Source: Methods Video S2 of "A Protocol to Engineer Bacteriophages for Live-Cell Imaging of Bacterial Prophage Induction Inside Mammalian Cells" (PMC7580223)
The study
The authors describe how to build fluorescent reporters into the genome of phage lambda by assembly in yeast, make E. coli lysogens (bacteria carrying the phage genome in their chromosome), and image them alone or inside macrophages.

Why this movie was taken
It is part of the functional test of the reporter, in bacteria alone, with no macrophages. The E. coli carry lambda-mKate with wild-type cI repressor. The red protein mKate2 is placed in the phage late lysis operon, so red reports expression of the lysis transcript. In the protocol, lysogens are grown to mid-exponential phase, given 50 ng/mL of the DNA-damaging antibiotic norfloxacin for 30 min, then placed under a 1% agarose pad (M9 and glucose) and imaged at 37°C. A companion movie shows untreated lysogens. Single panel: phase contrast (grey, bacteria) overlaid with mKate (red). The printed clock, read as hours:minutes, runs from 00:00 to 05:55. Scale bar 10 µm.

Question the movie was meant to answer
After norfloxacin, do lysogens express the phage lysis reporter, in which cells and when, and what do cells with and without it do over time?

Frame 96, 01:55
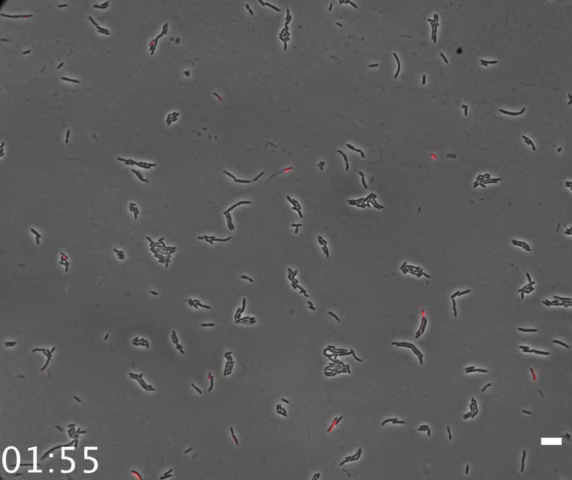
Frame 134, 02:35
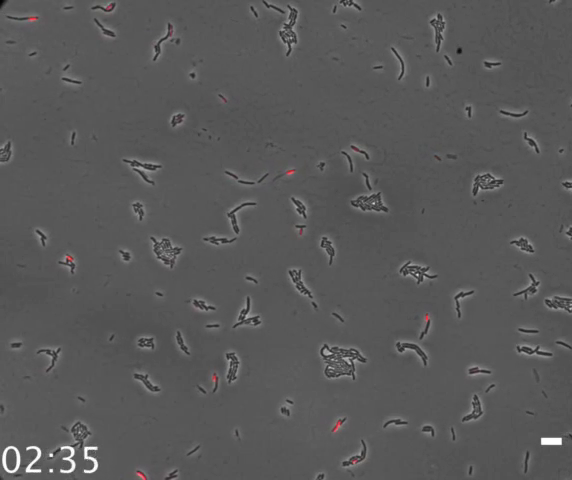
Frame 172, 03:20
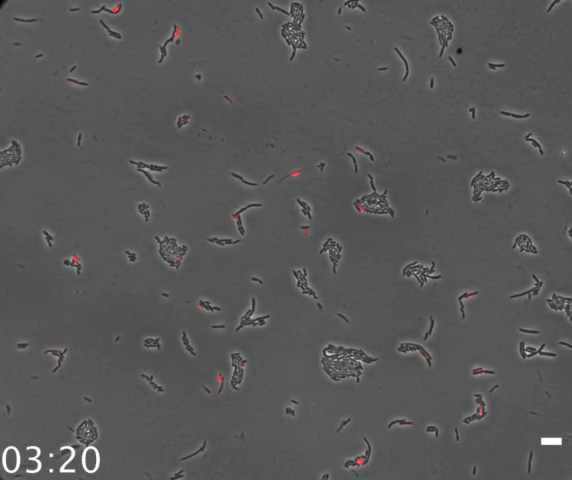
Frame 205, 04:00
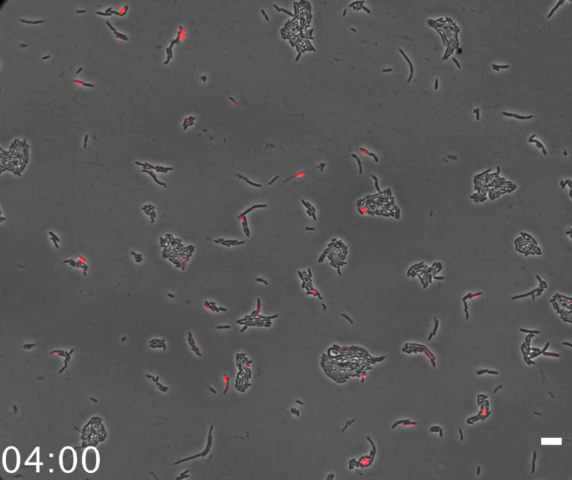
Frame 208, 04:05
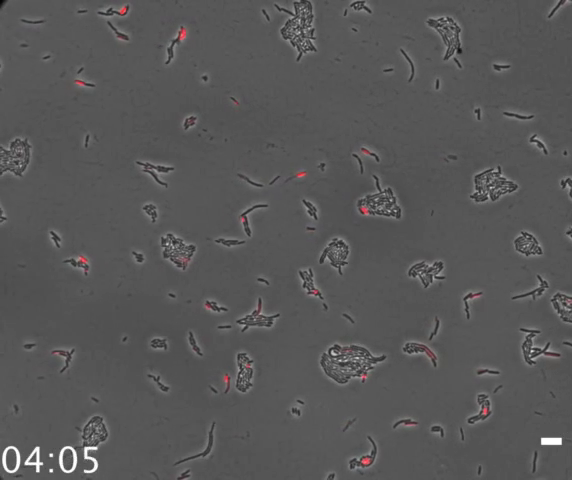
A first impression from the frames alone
A strongly mKate-positive compartment survives four hours beside its lysed sister without growing or dimming. Seen: after most of the filament becomes a ghost, its short end stays bright, with little change in length, to the end. Known: lambda holin triggers early when the membrane is de-energised, so a cell full of holin that lost its energy should lyse. Inference: simple metabolic death is not a sufficient explanation. The compartment may hold too little holin, may remain energised below the trigger threshold, or may carry defective lysis functions. A reporter insertion that disturbs holin or endolysin output is also possible. The starting compartments had a common cytoplasm or recent ancestor, so their divergence is informative.

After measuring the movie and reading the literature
A phage-expressing cell outlives its lysed neighbour for hours
After an antibiotic woke the virus in what was probably two joined bacterial cells, one burst while its partner kept reddening for about an hour and then sat unburst for three more; eight other isolated red cells in the film also stayed unburst to the end.

When a lambda prophage is induced, the late operon builds up holin until the membrane is breached and the cell bursts. The reader saw a red filament empty except for its tip, which stayed red for four hours, and asked why the tip did not burst. That cause cannot be tested here: the movies carry no holin, membrane-potential or viability marker.

The event is real in this one filament. It ghosts within one 5-minute step, and the tip, still joined to the ghost, is followed to the end. Two parts of the description change. The two parts were probably already separate cells: from 65 to 105 min the tip held a steady 0.46-0.50 of its sister's red per length, though no septal notch is resolved. And the tip did not merely persist. In a fixed box its red doubled after the sister burst, at the same slope as before (25.4 +/- 2.6 v 24.9 +/- 4.3 per min) for about an hour, then levelled off. Maturation of protein already made should have slowed at once and added roughly half as much, so continued late expression is the better reading. Some late pixels touch the display ceiling, so the plateau is less secure than the rise.

The obvious explanation, that the half-dose cell survived because it had too little holin, meets contrary evidence. Early brightness did not separate 13 scored losses from 15 holdouts (p = 0.13-0.58), the survivor ended as bright as its sister had been, and in 4 pairs where one unit ghosted, the redder one ghosted in only 2. Low holin remains possible, not shown.

The tip is not alone. By eye, 8 other isolated red cells stayed intact to the end, followed for 135-240 min. Only 3 of those, plus the target, outlast the longest scored loss of 175 min, so the rest may simply be waiting. My automatic count was rough: at least 2 of its 13 losses were false. One long-lived red cell also appears in the untreated movie.

A reporter insertion that breaks lysis is unlikely: mKate2 sits about 22 kb from the KanR insertion, between orf-401 and orf-314, and abrupt red-cell ghosts occur.

The source passages and Figures 7, 10 and 11 show no such cells; the parent paper could not be opened. The nearest opened study finds lambda lysis delayed and spread by weak late-promoter activity and slow growth, to 110.6 +/- 17.8 min. This looks like a long tail of that variability. What remains is modest: in this assay, a red cell is not necessarily about to lyse.

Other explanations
1. Synthesis stopped at about 110 min; the rise is mKate2 maturation in an arrested or dead but intact cell: about 20%. For: needs no active cell; plateau follows. Against: size and linearity of the rise.

2. Specific lysis block (holin/antiholin balance, endolysin shortfall, mutation) in a cell with enough late product: about 15%. For: final red at or above the sister's level at lysis; no significant dose difference. Against: a heritable defect is unlikely when the joined sister lysed.

3. Reporter insertion disturbs holin or endolysin: about 5%. Against: mKate2 lies about 22 kb from the KanR that replaces bor, between orf-401 and orf-314; abrupt ghosts occur (#1, #4, #7). An effect of KanR at bor was not tested.

4. Holin triggered, wall not cut: about 3%. Holes are micron-scale, so retained red argues against it.

5. Artefact (splice, wrong cell, clipping): about 2% for survival itself; clipping remains a real concern for the plateau. The 305 frames hold 72 distinct clock times; repeats do not create the effect.

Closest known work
PMC3166277 (opened in passages), the nearest: single-cell lysis times of heat-induced lambda lysogens. Same: lysis time varies, more so with weak pR' or slow growth. Differs: WT 65.1 +/- 3.2 min, weakest pR' mutant 110.6 +/- 17.8 min, timed from induction, not from red onset; no hours-long holdouts or sister pairs in the passages read. Left as new: isolated late-reporter-positive cells intact for 135-240 min, and one (the target) about 300 min after red onset.

PMC10865782 (opened in passages): holin rafts, polar lysis, depolarisation before lysis. Keyword search found nothing on filaments, septa or unlysed cells.

PMC5300877 (opened in passages): single-cell lambda infection; integration as backup 'should lysis unexpectedly fail'. Differs: infection; no holdouts in the passages read.

PMC9927085 (not opened; abstract): burst heterogeneity in lysis-deficient lysogens.
PMC13320796 (keyword search only, no match).

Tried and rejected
Same cytoplasm, divergent fate: disfavoured, tip already at half level. Leaky remnant: rejected, it brightens. Rise explained by maturation alone: my first-draft reading, now disfavoured by the fixed-box slope test. Half dose as the cause of survival: not supported by the 28-track test or by the 4 pairs. Kaplan-Meier values from a check are withdrawn: at least 2 of 13 losses were false and several tracks are microcolonies. Companion-movie tracked times were too long because background flicker gave 84 clock changes; the printed clock is used.

